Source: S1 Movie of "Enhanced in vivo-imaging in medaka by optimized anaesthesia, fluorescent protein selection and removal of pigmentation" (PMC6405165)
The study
The authors look for better conditions for long-term imaging of medaka fish (Oryzias latipes), comparing fluorescent proteins, anaesthetics and ways to remove pigment.

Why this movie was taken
It belongs to the anaesthesia comparison. It shows 60 wells in a grid of 10 columns by 6 rows, with one embryo loaded per well in random order. The colour tint marks the treatment (key at right) and is not fluorescence: α-Bungarotoxin (mRNA injected at the one-cell stage with eGFP mRNA), mock injection (eGFP mRNA only), Tricaine (1x, 0.02%), Etomidate (10 mg/l, in DMSO), DMSO (0.25%, solvent control) and wildtype (presumably the untreated control in 1x ERM medium). Embryos were removed from the chorion at stage 28. Imaging was brightfield with a 2x objective, one autofocused plane per time point, at 28°C. Images were taken about every 20 min (methods: 20 or 33 min) over roughly 40 h or more; the exact span of this movie is not stated. No clock or scale bar.

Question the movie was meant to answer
How much do embryos move over time under each treatment, and do the treatments differ?

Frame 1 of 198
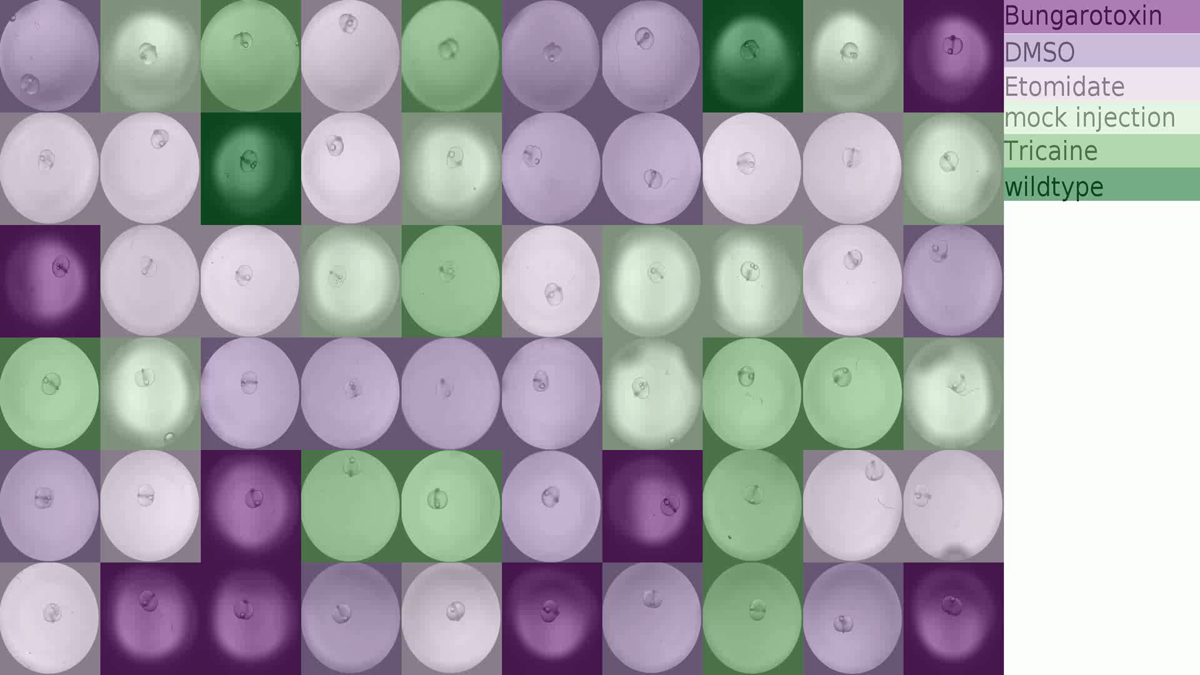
Each well holds one dechorionated medaka embryo, a small body wrapped around a large round yolk that feeds it until it can eat. In the close-up, the body crosses the yolk as a dark band, often beside a small round inclusion that is probably the oil droplet. Around stage 28 the somites are making muscle and spinal motor neurons are connecting to it, so spontaneous movement should begin or strengthen over the coming hours. With no chorion to confine it, a bending embryo can roll its yolk or shift across the well.

The treatments target different steps of that motor pathway. From other work, tricaine blocks voltage-gated sodium channels and so nerve and muscle impulses, etomidate enhances GABA-A receptor inhibition in the central nervous system, and α-bungarotoxin made from the injected mRNA blocks muscle acetylcholine receptors while neurons keep firing. Mock injection, DMSO and the two wildtype wells control for injection, solvent and normal behaviour.

Embryos in all six groups look similarly compact, with the body still closely applied to the yolk. Their varied orientations probably reflect loading. One frame cannot show who is moving, and images about 20 minutes apart will reveal changed posture or position rather than individual twitches.

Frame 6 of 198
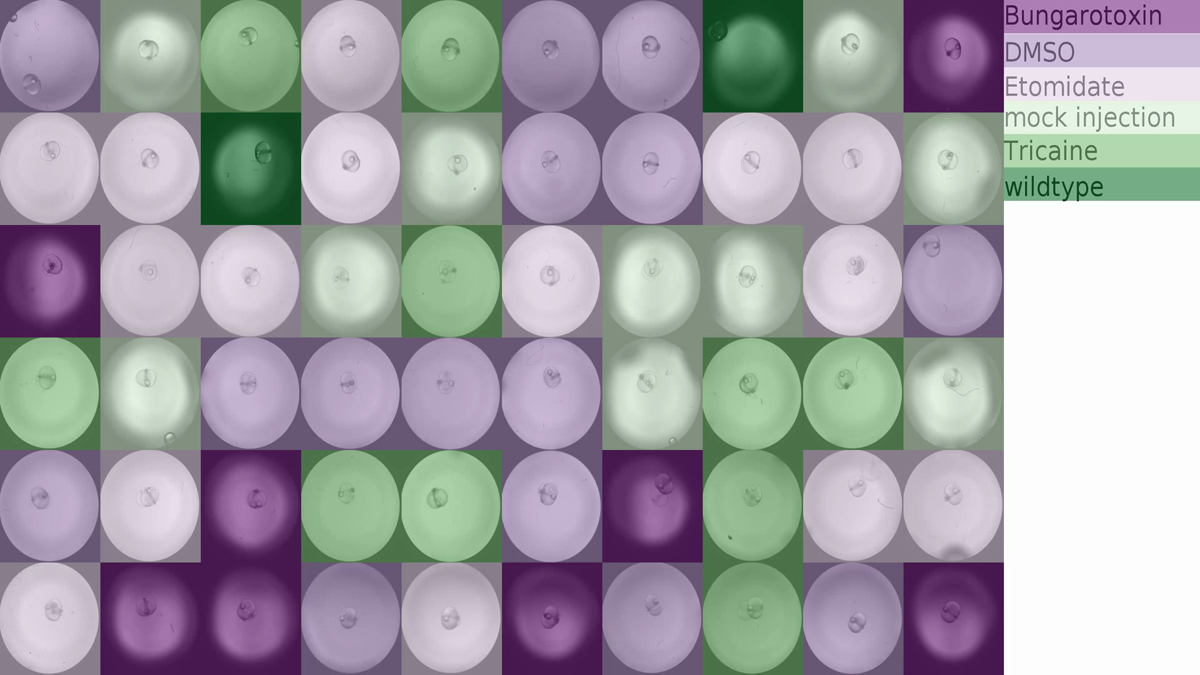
The embryos are probably settling in their wells, with active movement added in some of them. Displacement occurs in every group, including those meant to be paralysed. Several etomidate embryos and one tricaine embryo begin high in the well and lie near the centre by the next image, as does one DMSO embryo soon after. Such convergence on one resting place fits a dense yolk sliding down a curved floor better than swimming.

The two wildtypes do the opposite. One leaves the centre, reaches the wall within about an hour and stays there, while the other wanders before moving off-centre. This is probably muscle-driven bending, though two embryos are few.

One bungarotoxin embryo also climbs off-centre late in the interval. Its receptor block may be incomplete. In other medaka work, however, the yolk surface and outer periderm contract rhythmically between gastrulation and mid-somitogenesis [PMC10336567], before muscle twitching takes over. If the tail end of that phase reaches stage 28, it could roll even a paralysed embryo. So, qualifying my first note, changed position alone does not prove motor activity, and this early period cannot rank the treatments.

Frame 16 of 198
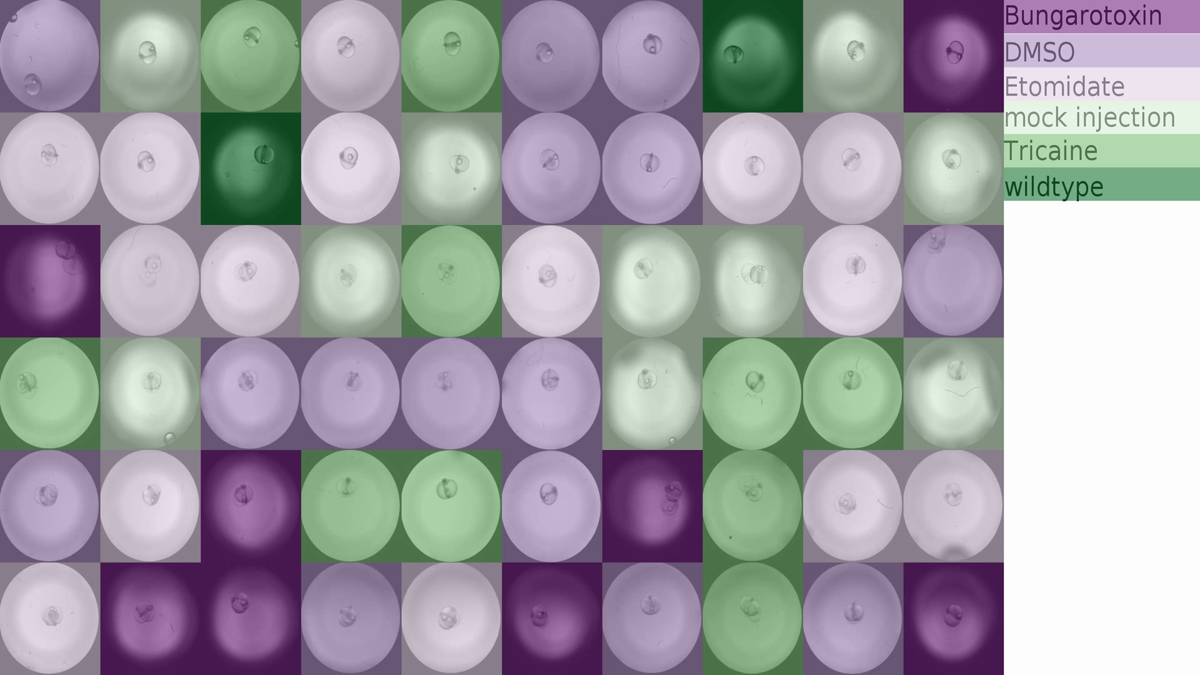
Embryos in all six groups keep rolling, so passive settling no longer explains most of the motion. One bungarotoxin embryo leaves the middle of its well and creeps step by step to the wall, and a tricaine embryo later makes the same outward drift in a different direction. One wildtype, by contrast, comes back in from the wall, while the other stays off-centre. These differing directions argue against a shared tilt or jolt of the plate.

In many wells, including drugged ones, the body band changes angle while the yolk barely travels. Slow turning like this fits yolk-sac surface contractions, which bungarotoxin should spare because they need no muscle acetylcholine receptors. Incomplete block is the main alternative, and snapshots cannot separate the two. An etomidate embryo also shifts repeatedly, its doubled outline probably being blended time points rather than a second embryo. No treatment yet stands out as still.

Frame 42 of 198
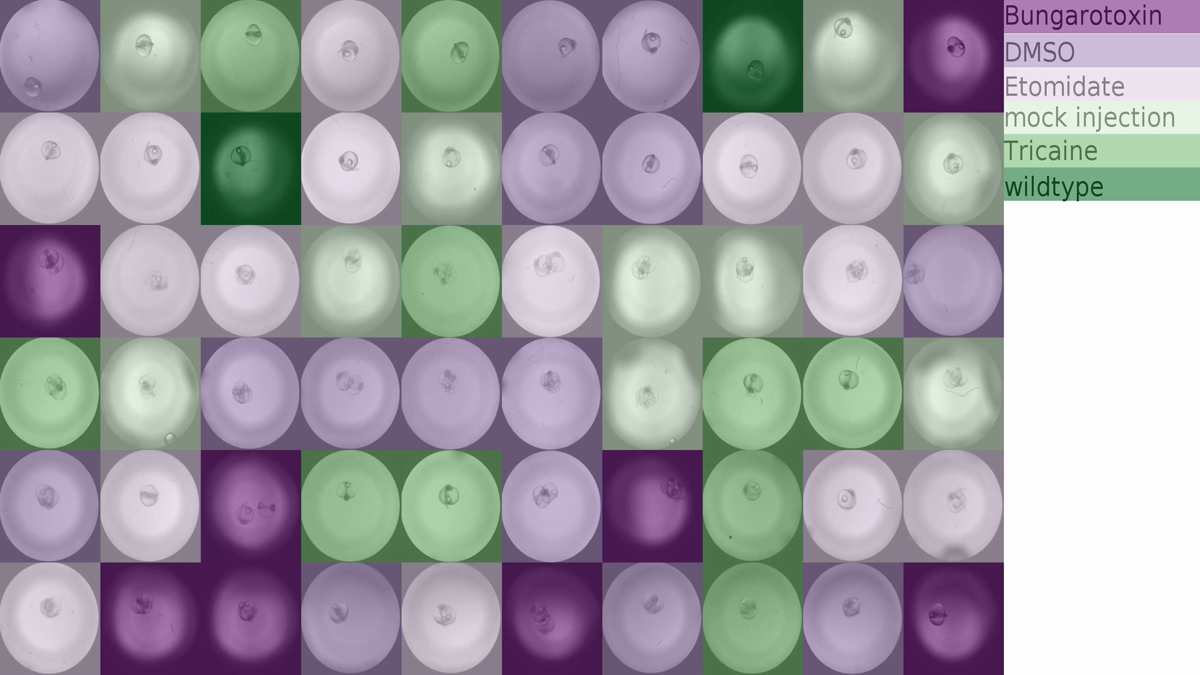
Embryos in all six groups are still turning and rolling, and the treatments are not yet separated. The strongest mover in the close-up is a bungarotoxin embryo: single and near its well's centre at first, it later appears as two faint outlines more than a yolk's width apart. Blended time points probably cause this, so the gap would record one embryo's rapid shift. An etomidate and a DMSO embryo also alternate between single and double outlines, which supports blending.

Motion reverses as well as drifts. A tricaine embryo leaves the wall, returns and ends near the centre, while other tricaine embryos mainly turn in place. One wildtype moves lower in its well; the other stays off-centre and mostly rotates.

Such back-and-forth rolling still suits yolk-sac contractions, perhaps with weakly anchored embryos travelling furthest. The bungarotoxin embryo's large shifts could equally mean too little toxin to silence its muscles. The bodies remain closely applied to the yolk.

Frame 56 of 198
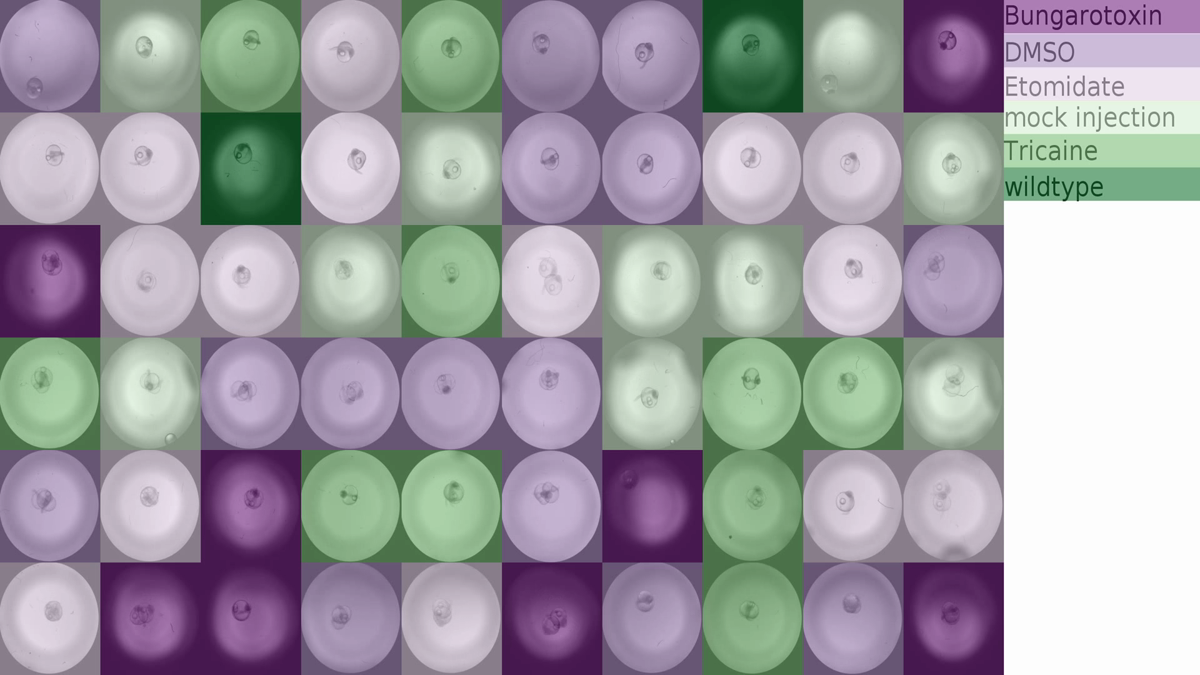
The embryos are still rolling in every group, and large trips now occur both with and without drug. One bungarotoxin embryo crosses most of its well, passing from one wall through the lower centre to the opposite side, then staying there. Another travels back and forth across its well, while the one that showed paired outlines settles near the centre and turns on the spot. An etomidate embryo drifts to the side and returns toward the centre, while a mock-injected embryo travels from high in its well to the far edge. One wildtype moves back inward; the other mainly turns.

The crossing embryo's successive positions suggest a multi-step roll rather than a single kick. Yolk-sac contractions could drive that, but so could partly blocked muscle, since injected toxin dose probably varies between embryos.

Several tricaine embryos, by contrast, mostly rotate near the centre, and two of them almost stop turning in the second half of the interval. Without sodium-channel impulses, perhaps only slow contractions remain to turn them, and these may be fading. This is a weak hint, because some DMSO embryos also stay local, including one held at the wall throughout.

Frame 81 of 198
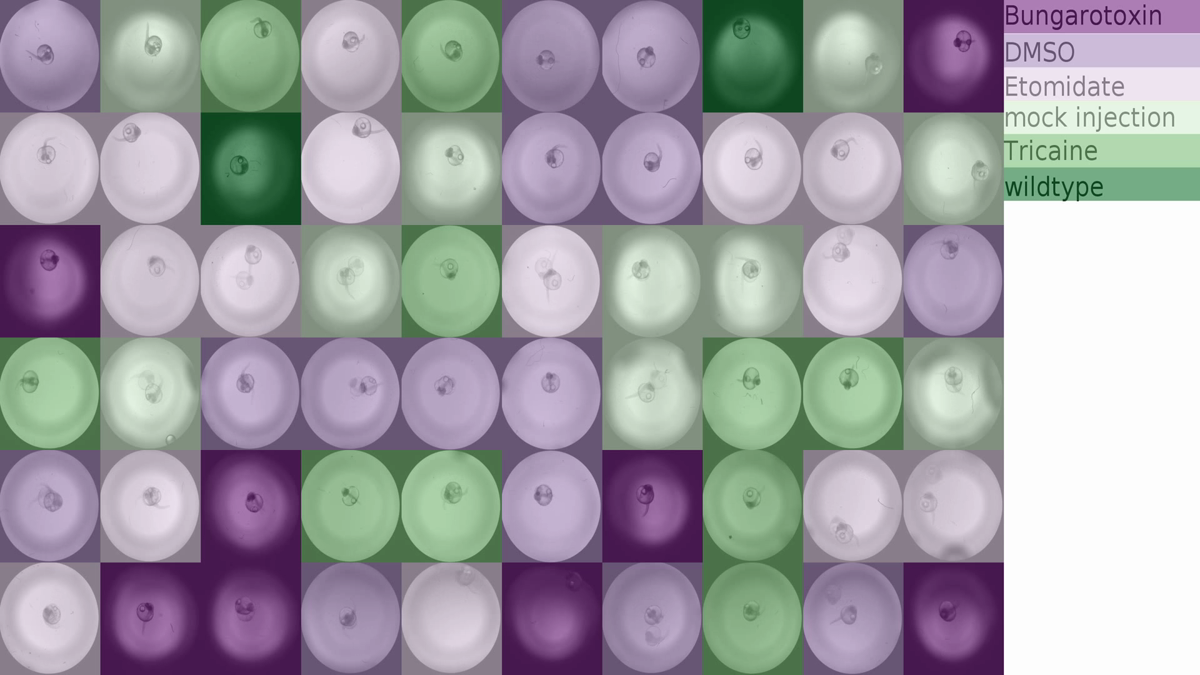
The treatments are beginning to separate, probably because spinal motor circuits now drive stronger muscle and a freer tail gives those bends more leverage. Thin tails now project beyond the yolk in many embryos, including bungarotoxin ones, so tail outgrowth itself does not appear to depend on movement.

Mock-injected embryos make repeated large trips: one goes low, then high, then to the far wall, and another reaches the wall and comes back. Several DMSO embryos also shift widely. Etomidate embryos are getting livelier, including one that sat nearly still and then wandered, which suggests that enhanced GABA-A inhibition does not fully silence the motor network at this dose.

The bungarotoxin embryos instead come to rest one after another. The one that had crossed its well returns inward and then stays put, tail extended; another moves outward, reaches the wall and lodges there. By the end six of the eight hardly change between images, while two still turn on the spot. This weakens my partial-block explanation. Yolk-surface contractions that fade as somitogenesis ends fit better than accumulating toxin, because in zebrafish the same kind of mRNA blocks even the first twitches [PMC4526548]. Two neighbouring tricaine embryos also barely travel, but a third still moves outward, so the separation is incomplete.

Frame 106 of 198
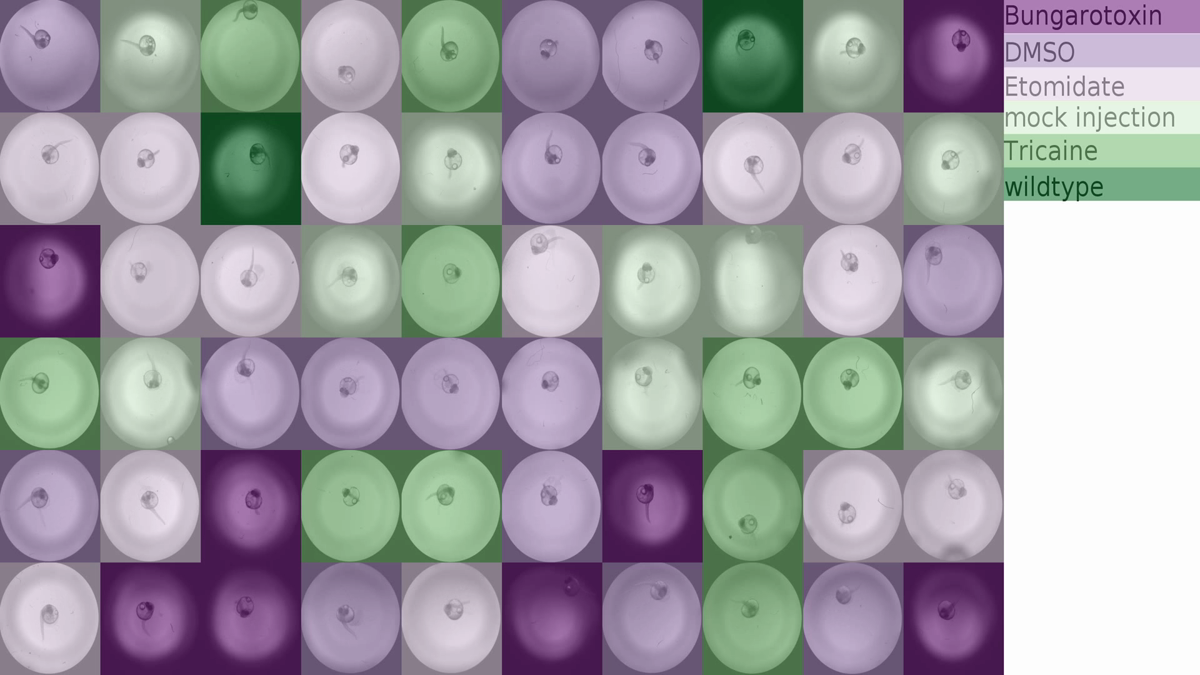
The bungarotoxin embryos have become the group that travels least: all eight keep nearly the same place, including the one that earlier crossed its well, while their tails stay extended or lengthen. Not all are motionless. One still changes orientation at almost every image, a second turns through about a full circle counterclockwise on the spot, and a third swings through about a quarter turn before stopping. Rolling that dwindles to turning in place fits yolk-surface contractions that subside with age, although a lasting partial block in these three is possible. Motor neurons may still be firing, since the toxin acts at the muscle receptor.

Most tricaine embryos hold position too, several while turning in place, but one moves to the wall, one drops lower in its well and one drifts inward, so sodium-channel block at this dose looks less uniform.

Etomidate embryos remain mobile. One goes from one wall to the opposite wall and then back to the centre; another leaves the wall gradually. GABA-A enhancement probably leaves enough spinal output to drive such trips. Both wildtypes also relocate. A formerly roaming mock-injected embryo now stays near the centre, yet its tail points a new way almost every time, so displacement alone underestimates its activity.

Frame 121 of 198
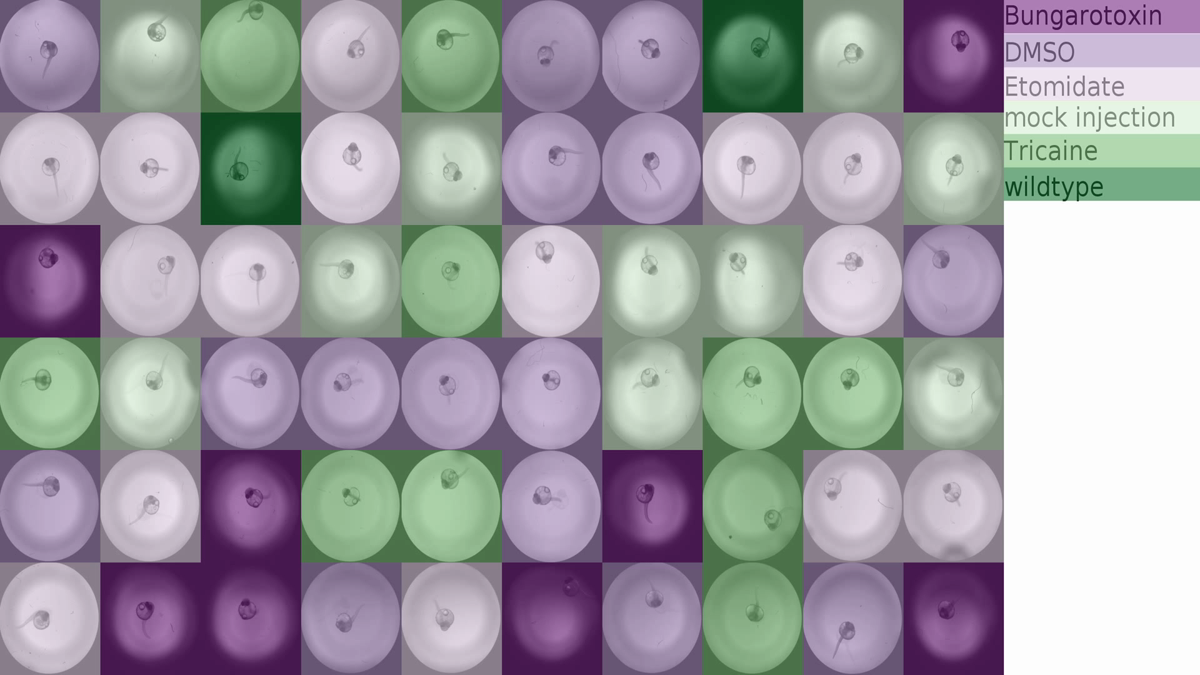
The motor system still works in the controls, while the bungarotoxin embryos remain the quietest group. All eight keep essentially the same position, though two swing on the spot, each through about a quarter turn. Those small turns fit residual yolk-sac contraction, with slight incomplete block as the alternative.

One wildtype, by contrast, appears somewhere different at almost every sampled time, crossing between upper and lower parts of its well. A mock-injected embryo leaves the wall for the interior, so injection alone does not immobilise.

Tricaine splits. Several embryos barely shift, but one at the wall moves along it, and another drops slightly, then climbs away with its tail pointing a new way. Sodium-channel block is probably too shallow in these individuals.

One etomidate embryo reverses its tail direction repeatedly around an almost fixed yolk, apparently pivoting as a whole, which suggests spinal output persists. Stillness is not proof of drug action, however: one DMSO embryo also hardly moves.

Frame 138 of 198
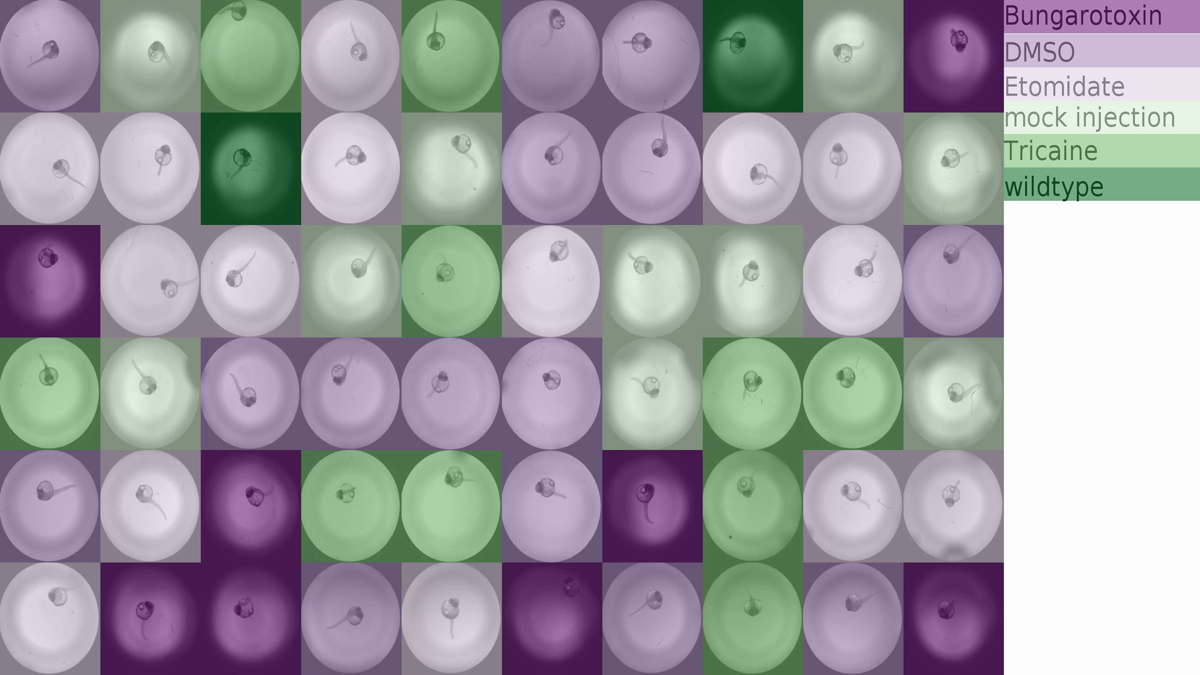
The motor system is now vigorous wherever the path to the muscle is open, and etomidate does not close it. One etomidate embryo lies in a new part of its well at almost every sampled time, crossing from side to side, and its neighbour repeatedly reverses its tail. The dose may be too low, or GABA-A currents may still be weakly inhibitory in immature neurons, as reported in other young vertebrates. The wildtype, mock-injected and DMSO embryos nearby also keep reorienting, so strong tail bends probably turn the whole body.

All eight bungarotoxin embryos hold their places. The last one still turning swings through roughly another quarter turn and then stops, so the small turns seen earlier do not build into roaming. That argues against recovering muscle transmission and suggests the toxin still occupies the receptors.

Tricaine remains patchy: several embryos barely shift, while one leaves the wall for the interior and another keeps changing tail direction near the wall. One DMSO embryo still hardly travels.

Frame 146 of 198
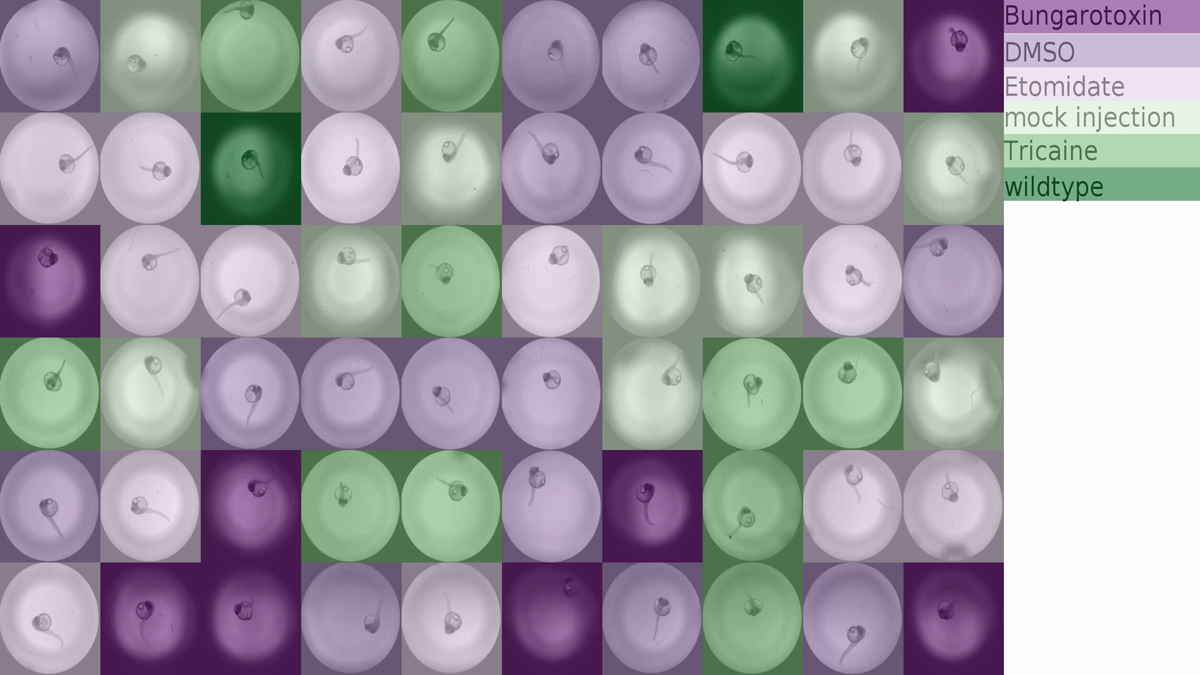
The embryos now show two visibly different kinds of motion. Where the path to muscle is open, movement is abrupt and unordered: one etomidate embryo goes from one side of its well to the other, up to the wall, back down and up again, and the DMSO and mock-injected embryos around it reorient as freely. The solvent therefore does not suppress movement, and the wildtypes also keep turning, travelling little.

In two tricaine embryos the tail swings gradually in one direction with the yolk nearly in place, and a third creeps step by step around its well to the lower part. Such slow, ordered motion could come from sparse, weak bends escaping an incomplete sodium-channel block. Yolk-sac contractions are the alternative, but other medaka work places them between gastrulation and mid-somitogenesis [PMC10336567], a stage these embryos should have passed many hours ago.

The bungarotoxin embryos stay put, apart from one that shifts by a fraction of a yolk's width between two images, its tail curve little changed. That looks more like a passive body slipping than a twitch, consistent with lasting receptor block. One etomidate embryo also hardly moves, as does the quiet DMSO embryo, so individual stillness remains ambiguous.

